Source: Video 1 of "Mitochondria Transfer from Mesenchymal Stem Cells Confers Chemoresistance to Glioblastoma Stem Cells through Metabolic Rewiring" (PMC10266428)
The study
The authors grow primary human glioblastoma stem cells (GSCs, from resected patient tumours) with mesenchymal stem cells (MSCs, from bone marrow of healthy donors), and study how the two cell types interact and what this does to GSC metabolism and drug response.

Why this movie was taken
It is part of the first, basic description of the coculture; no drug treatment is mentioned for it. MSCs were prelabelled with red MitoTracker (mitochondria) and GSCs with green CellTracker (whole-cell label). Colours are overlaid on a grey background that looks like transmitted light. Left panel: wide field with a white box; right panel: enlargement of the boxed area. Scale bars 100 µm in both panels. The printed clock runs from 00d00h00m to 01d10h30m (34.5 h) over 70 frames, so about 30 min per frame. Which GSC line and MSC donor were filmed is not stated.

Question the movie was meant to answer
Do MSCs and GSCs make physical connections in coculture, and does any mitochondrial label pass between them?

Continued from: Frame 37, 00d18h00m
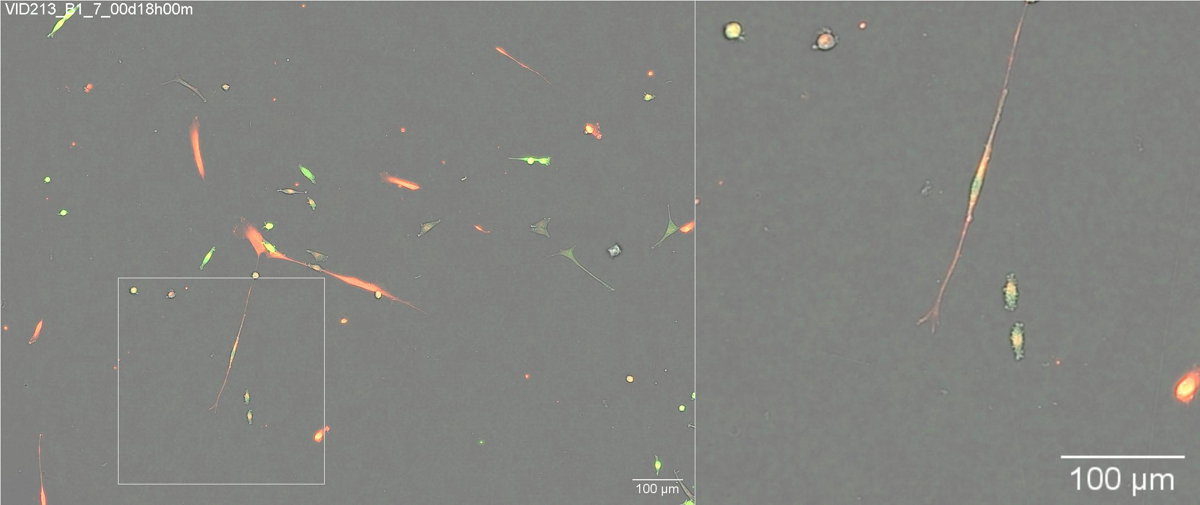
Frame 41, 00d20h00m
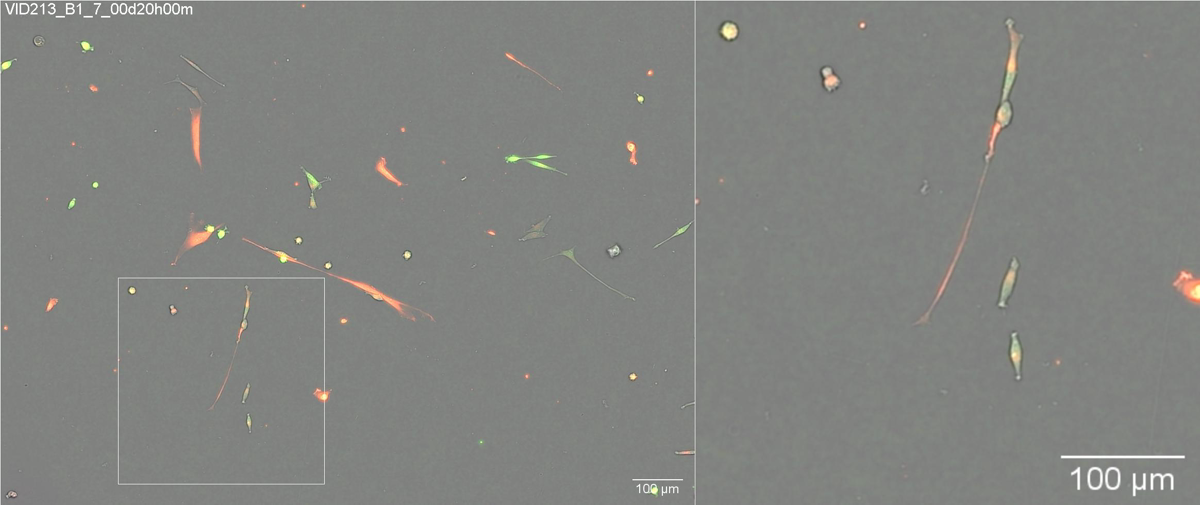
The enlarged MSC's drawn-out tail appears to break near the MSC body, leaving a MitoTracker-positive segment with the GSC. The tail is continuous at 18h30m. By 19h00m its upper part is gone, a round cell formerly near the junction sits about 70 µm closer to the GSC, and the MSC body is moving off the chain. This fits release of tension and recoil, with the forked foot still anchored. By 20h00m the upper end has spread upward again with its own foot, so living cytoplasm remains, from the GSC, the round cell or a previously overlapped MSC. The segment could supply MSC mitochondria to the GSC, but uptake is not shown.

The GSC daughters rejoin end to end by 18h30m, overlap, then draw out a roughly 20 µm thread at 19h30m that is gone by 20h00m. GSCs can therefore form brief bridges without MSCs, most simply by stretching a contact; an unresolved cytokinetic bridge is less likely after the earlier gap.

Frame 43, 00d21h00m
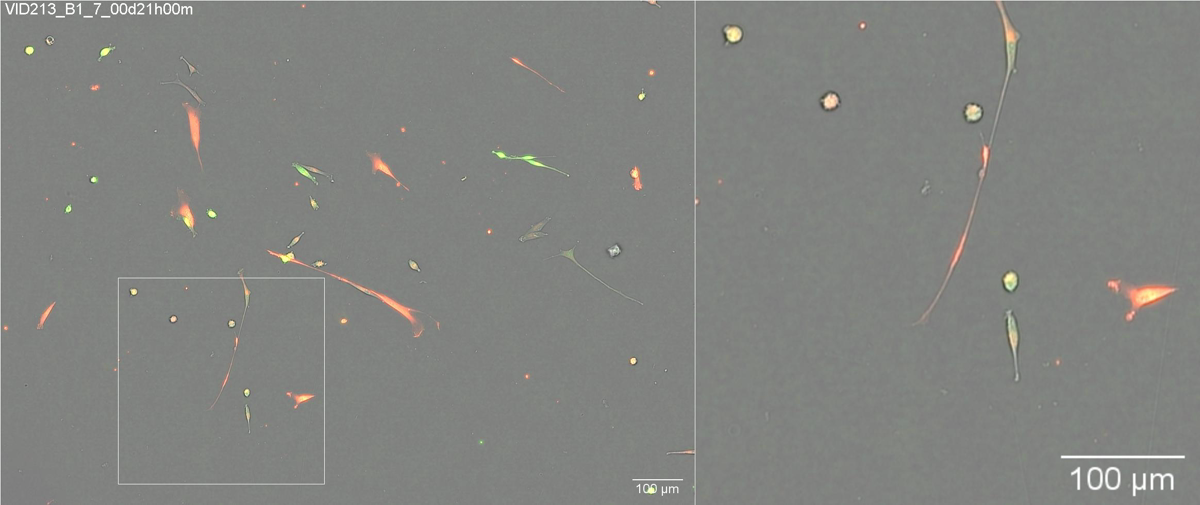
The cell at the tail's upper end is crawling away and drawing its rear contact into a new thread, while most MitoTracker-rich material stays behind. The thread appears by 20h30m and reaches about 60 µm by 21h00m with little MitoTracker, again suggesting a stretched contact rather than a newly built nanotube. The round cell, still attached at 20h30m, then lets go and lies beside the thread, so the mixed-label upper cell is a separate body, probably the original GSC. That the bright segment does not travel with it weakens my suggestion that the segment was supplying this GSC. In the anchored tail, label gathers into a swelling, perhaps from mitochondrial clustering or cytoplasmic flow.

One GSC daughter rounds within 30 min, only about four hours after dividing, so reversible contraction is far likelier than another mitosis, though early death remains possible. Conversely, three round cells near the chain become spindles, showing renewed attachment. A compact MSC spreads and advances towards the daughters with ruffled protrusions, without touching them.

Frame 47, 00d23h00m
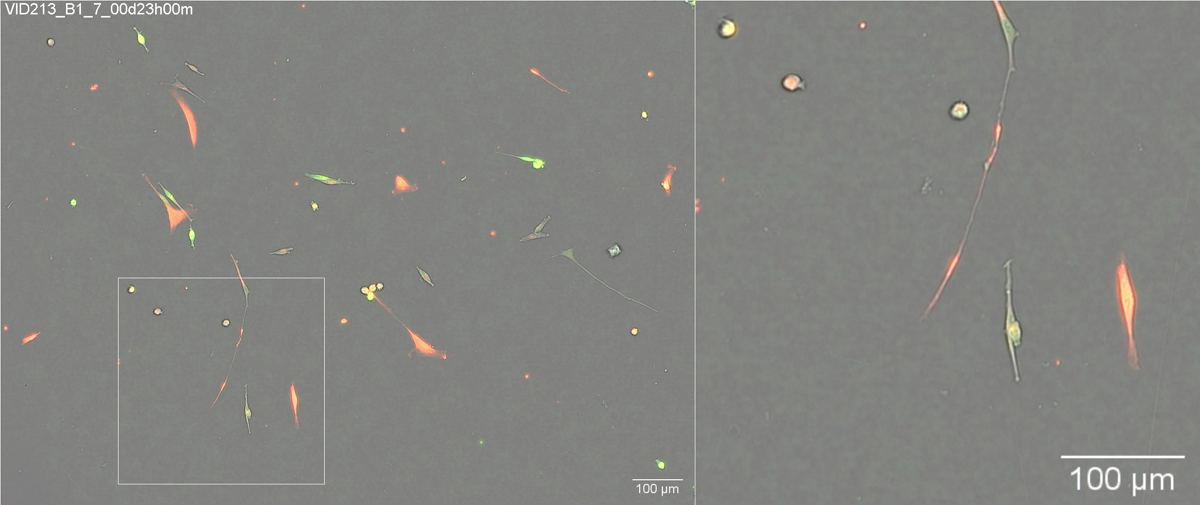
The long chain MSC is pulling in its trailing process and hauling GSCs with it. By 22h00m several CellTracker-positive cells on or near the process have rounded and gathered at its end, about four in all. The end then moves roughly 50 µm every half hour towards the MSC body, with the cluster still attached, while the MSC front advances. Rear contraction by actomyosin probably drives this, so MSC adhesion can transport rounded GSCs as well as give them a track.

The rounded GSC daughter elongates by 21h30m, rounds again by 22h00m, then joins its sister by 22h30m. This makes early death unlikely and shows GSC cohesion without MSCs. The nearby MSC polarises from several arms into a spindle alongside them, making no contact.

The anchored tail thins between two MitoTracker-rich swellings, probably as mitochondria or cytoplasm cluster. The thread to the upper GSC persists with little MitoTracker, so there is still no visible transfer along it.

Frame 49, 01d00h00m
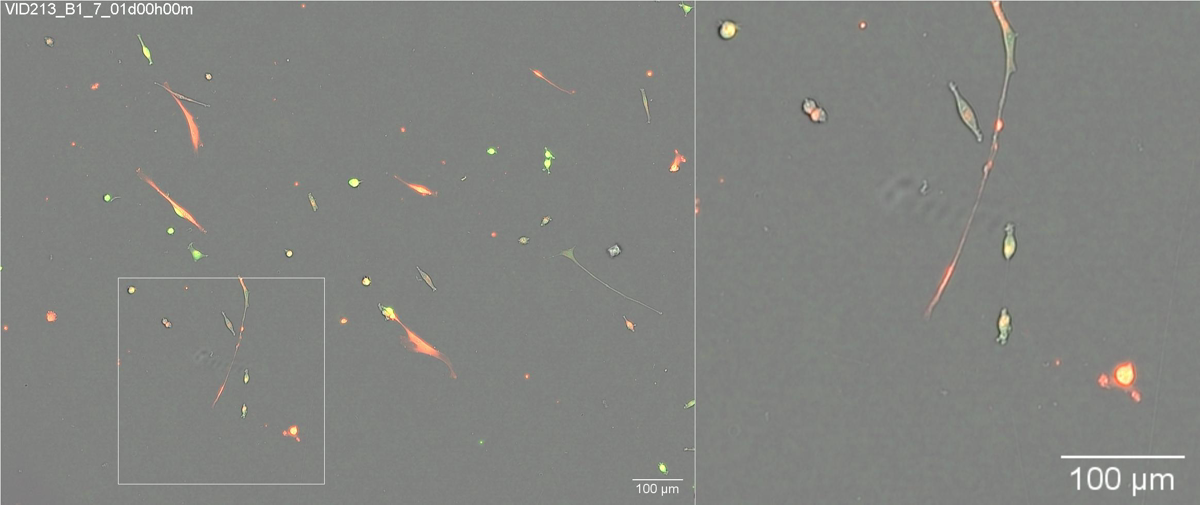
The GSC daughters break contact by polarising in opposite directions, showing that they can pull apart as well as cohere. They lie end to end at 23h30m with activity at their outer ends; by 01d00h00m their bodies are about 70 µm apart, each with its ruffled or blebby end facing outward. A barely visible line spans the gap, possibly a stretched contact or retraction fibre.

The nearby MSC shortens from a spindle with its rear withdrawn and a ruffled front, then rounds with small protrusions on two sides. Contraction and lost adhesion probably concentrate its MitoTracker; repolarisation, mitosis or stress could follow.

The upper GSC pulls in its far end by roughly 40 µm in the last half hour, and its body thickens down the thread towards the anchored tail. This shows the link is still usable, but not that MitoTracker crosses it. Beside the tail, a round mixed-label cell reattaches as a spindle.

The chain MSC keeps shortening its process, more slowly, with GSCs still bunched on its end; one round cell appears left behind.

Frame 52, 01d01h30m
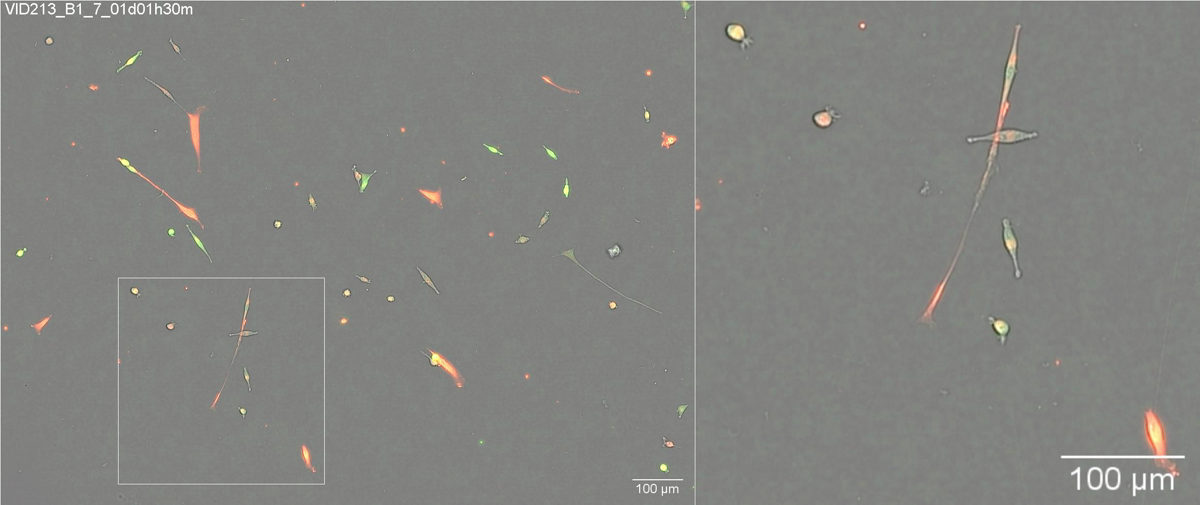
The MSC near the GSC daughters resolves its rounding by repolarising, not dividing. It elongates with a ruffled front within 30 min, contracts again at 01d01h00m, then stretches on, ending roughly 50 µm away. Alternating protrusion and contraction probably drives this. The daughters stay apart and round within the same half hour; one respreads into a spindle while the other only begins to protrude, so their shape cycles recover separately.

The mixed-label cell beside the anchored tail rounds against it by 00h30m, then extends processes across it by 01h30m. Thus a GSC can cross an MSC process rather than follow it as a track. The upper GSC keeps shortening towards the tail, its thread consumed, and now abuts a MitoTracker-rich swelling; close contact still does not show transfer.

The chain MSC shortens abruptly in the last half hour, from about 165 to 90 µm. One GSC or cluster is hauled onto its body, but others remain behind as free cells, so rear retraction transports only those that adhere firmly.

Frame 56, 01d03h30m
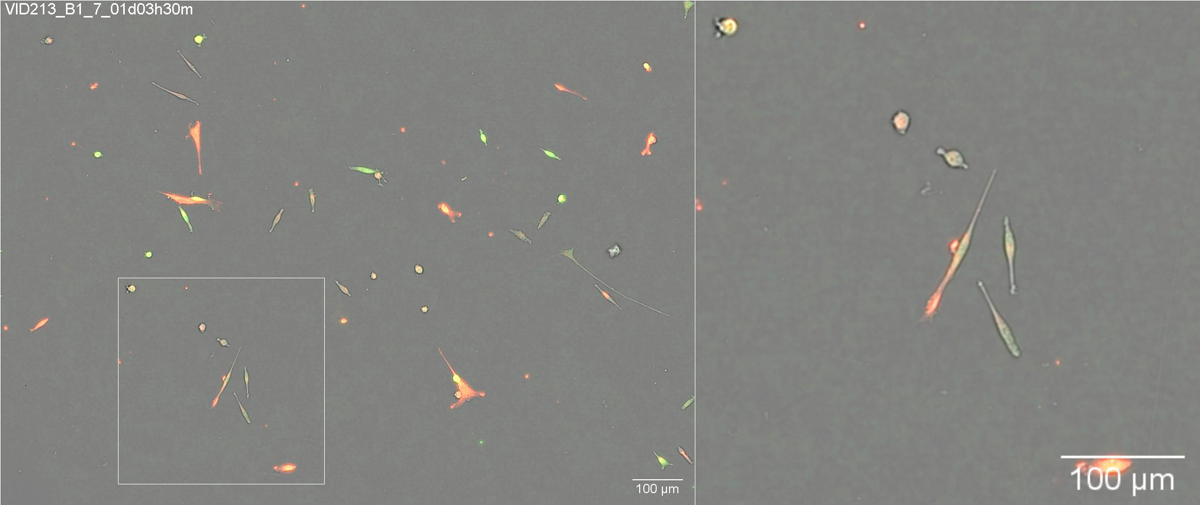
The upper GSC snaps down onto the MSC tail remnant and then crawls along it, ending as one continuous spindle of mixed label. By 02h00m its upper attachment is gone and it is a compact mass on the MitoTracker-rich swelling. It then regrows an upper process while a ruffled margin advances down the thread, reaching the still-anchored foot by 03h30m; the whole structure has shortened from about 250 to 130 µm. MitoTracker now lies along the spindle and in a bright round body at its side. This reopens the possibility, which I had downplayed, that the remnant supplies this GSC, but close overlap, engulfment or fusion would look alike.

The crossing cell is freed, rounds, then begins to re-elongate. Both GSC daughters recover as spindles by 03h00m, out of contact.

Another MSC withdraws roughly 90 µm of process within 30 min; a round GSC probably remains where its tip had been. The chain MSC respreads with three arms, still carrying GSCs, so contraction does not end its motility.

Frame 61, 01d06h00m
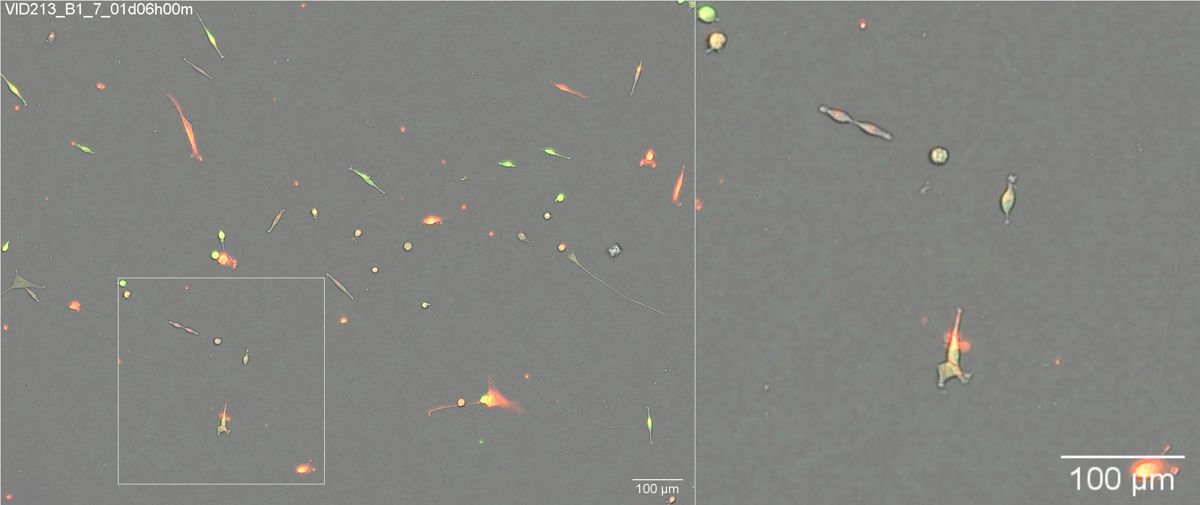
The MSC tail remnant is being dragged and broken up by GSCs rather than acting as a fixed bridge. By 04h00 the mixed spindle snaps into a compact CellTracker-bright body beside lumpy MitoTracker-rich material, the anchored foot following later. The cell then re-elongates, drawing fine retraction fibres, and leaves a small MitoTracker-positive piece on the substrate. Discrete lumps on its flank favour attached or engulfed MSC debris over fusion, though the mixed label in its body leaves transfer unresolved. A neighbouring GSC probably rounds onto its upper end at 05h30; by 06h00 a weakly MitoTracker-labelled fan spreads from the opposite end, from either cell.

Another mixed-label GSC is dividing away from any MSC: round from 04h30, it shows two parallel pale bands at 05h30, as in the earlier division and probably separating chromosome sets, and is two narrowly joined, elongated bodies by 06h00.

The chain MSC contracts, then redraws a long rear process carrying one rounded GSC, with another on its body. A second MSC, now compact, moves roughly 140 µm with GSCs attached, again showing adhesive transport.

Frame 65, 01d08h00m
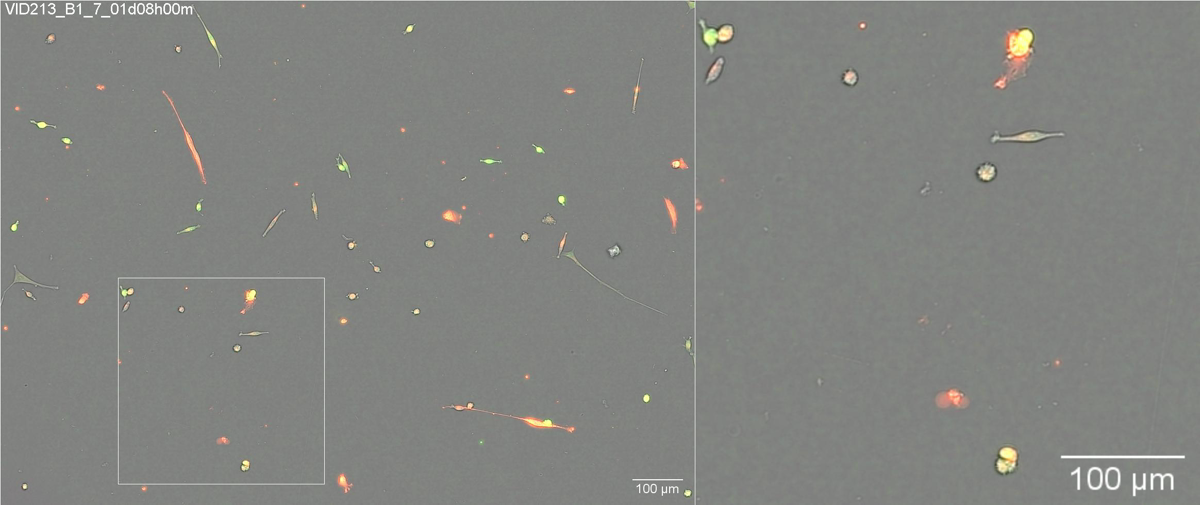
The two GSCs on the MSC tail remnant shed its MitoTracker-rich lumps, showing that most of this material was attached outside them rather than engulfed, contrary to the option I left open. At 06h30m they resolve as crossed cells, so the earlier fan probably belonged to one of them. By 07h30m the mixed-label spindle crawls out while a paler triangular GSC stays on the lumps, their ends apparently touching. Within 30 min both round into a pair roughly 65 µm away, probably by contraction through that contact, leaving the lumps and two diffuse, bleb-like bodies behind. Mixed label persists in the departed GSC, so overlap cannot explain it; leakage or earlier transfer could.

The narrowly joined GSC separates by 06h30m into two rounded daughters nearly 100 µm apart, completing its division.

The round GSC riding the chain MSC's rear process becomes oval at 06h30m and two smaller touching bodies at 07h00m, most simply by dividing; by 08h00m one flattens along the process. GSCs can therefore apparently divide while held on an MSC, which meanwhile polarises and advances, trailing the process and pair. On another moving MSC, a GSC stretches off, then gathers back onto it.

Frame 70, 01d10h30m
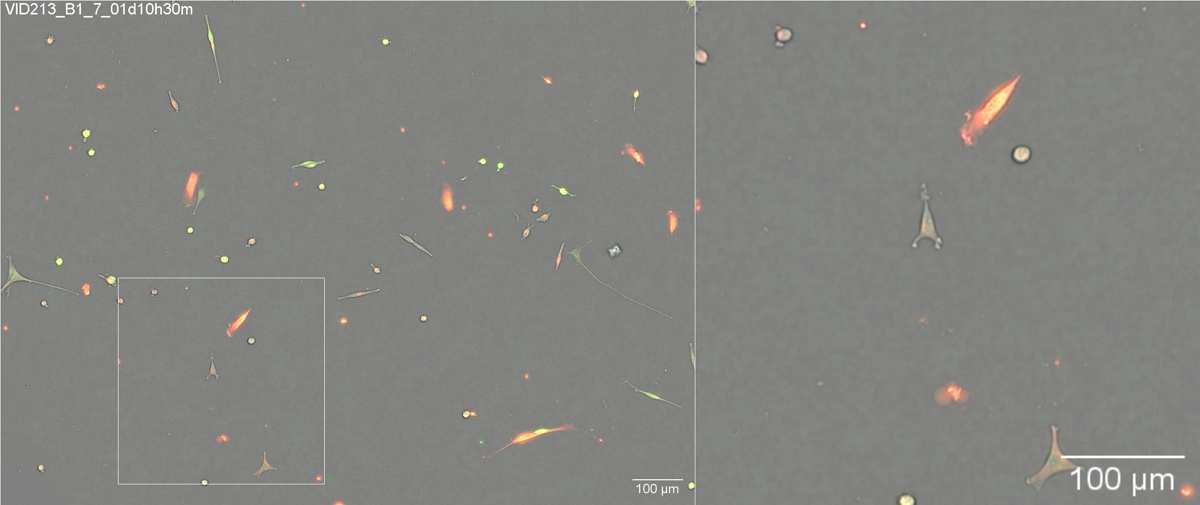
Contacts keep breaking and re-forming, and overlap accounts for only part of the mixed label. In the enlarged area, the CellTracker-bright GSC bunched on its MSC is off it by 09h00m and moves away. Its MitoTracker-to-CellTracker ratio falls from about 1.3 on the MSC to about 0.85 clear of it, within the range of other free CellTracker-bright GSCs. The freed MSC stretches into a spindle, compacts, then re-extends with a ruffled front.

A mixed-label GSC alternates between round and elongated roughly every half hour to hour without an MSC, probably through cyclic contractility and adhesion. The neighbouring round cell only smooths its blebs, so its fate is open. The crossed pair separates; one spreads into a triangle still carrying MitoTracker. The shed lumps stay put, so they behave as inert MSC debris.

The chain MSC's rear process is still joined at 09h00m but gone by 09h30m, leaving its two GSCs behind, one with a MitoTracker-positive fragment, and the MSC seems to reverse polarity with another GSC aboard. A further MSC withdraws a long process as a GSC lies alongside.

The movie therefore shows reversible, load-bearing contacts, mostly stretched processes; MitoTracker in free GSCs is compatible with transfer but does not exclude dye leakage.

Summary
In this coculture, MSCs spread, crawl and draw out long processes, while GSCs attach to them, glide along them and let go. Contacts are present at 00d00h00m. By 01h00m an MSC appears to tow its GSC partner, and by 01h30m the GSC has recoiled onto it. Similar stretching, recoil and respreading recur, leaving only a tip contact at 05h30m and a thread of about 80 µm by 08h30m. Contractile tension, with adhesion stronger on the MSC than on the substrate, probably drives this. By 16h00m a GSC lies along a long MSC tail, which appears to break by 19h00m and leaves a MitoTracker-positive remnant that GSCs later drag and break up. Meanwhile, GSCs divide without MSC contact (10h30m, 17h00m and 01d06h00m) and probably also while riding an MSC process (01d07h00m), and an MSC hauls clustered GSCs on its shortening process (22h00m to 23h00m). By 01d08h00m much of the remnant is shed as lumps. At 01d10h30m contacts are still changing, with some GSCs on MSCs and others free.

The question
The movie answers it partly. It clearly supports physical connections: contacts at 00h00m, towing at 01h00m, the tip contact at 05h30m and the GSC on an MSC process at 16h00m. Most threads whose origin is visible form by stretching existing contacts; none is shown to be a nanotube.

Mitochondrial transfer is not established. Several free GSCs carry MitoTracker signal at 00h00m, and a round one with no visible MSC contact rises from a MitoTracker-to-CellTracker ratio of about 0.6 to 0.85 by 16h00m, so there is a baseline and a slow contact-independent gain. The best case for local gain is the GSC of the enlarged pair: its ratio is 0.5 to 0.65 until 08h30m, and about 1.2 when it projects clear of the MSC tail at 15h00m, after prolonged contact. This suggests MSC label entered it, although two overlapping bodies at 11h00m to 13h00m leave some doubt about identity. Dye alone could explain it: in other cocultures MitoTracker passes between touching cells more often than mitochondria do (PMC10917768), and can reach recipients through conditioned medium (PMC13030966). No mitochondrion is seen crossing a thread, and those resolved carry little MitoTracker. Frames 30 min apart could miss transfer.

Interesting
1. GSCs round and re-elongate, often within 30 to 60 min, with or without MSCs. This suggests intrinsic contractile cycling, although several roundings end in division. I am fairly confident of the cycling, less of its cause. Test with faster imaging, a chromatin marker, and ROCK or myosin inhibition, including GSCs alone.

2. MSCs carry GSCs, notably at 22h00m to 23h00m and until 01d01h30m, when some are left behind. MSC migration might disperse tumour cells according to adhesion strength. I am confident of the movement, not of its relevance in tissue. Test by blocking cadherins or integrins and tracking GSC displacement, then repeat in 3D matrix or brain slices.

3. MSCs probably leave MitoTracker-positive material behind: a tail remnant after 19h00m and lumps shed by 01d08h00m. GSCs might acquire mitochondria from such material without a bridge. I am moderately sure of the shedding; uptake is not shown. Test with genetically encoded MSC mitochondrial and membrane markers, confocal imaging, donor mtDNA in sorted GSCs, and conditioned-medium controls for leaked dye.

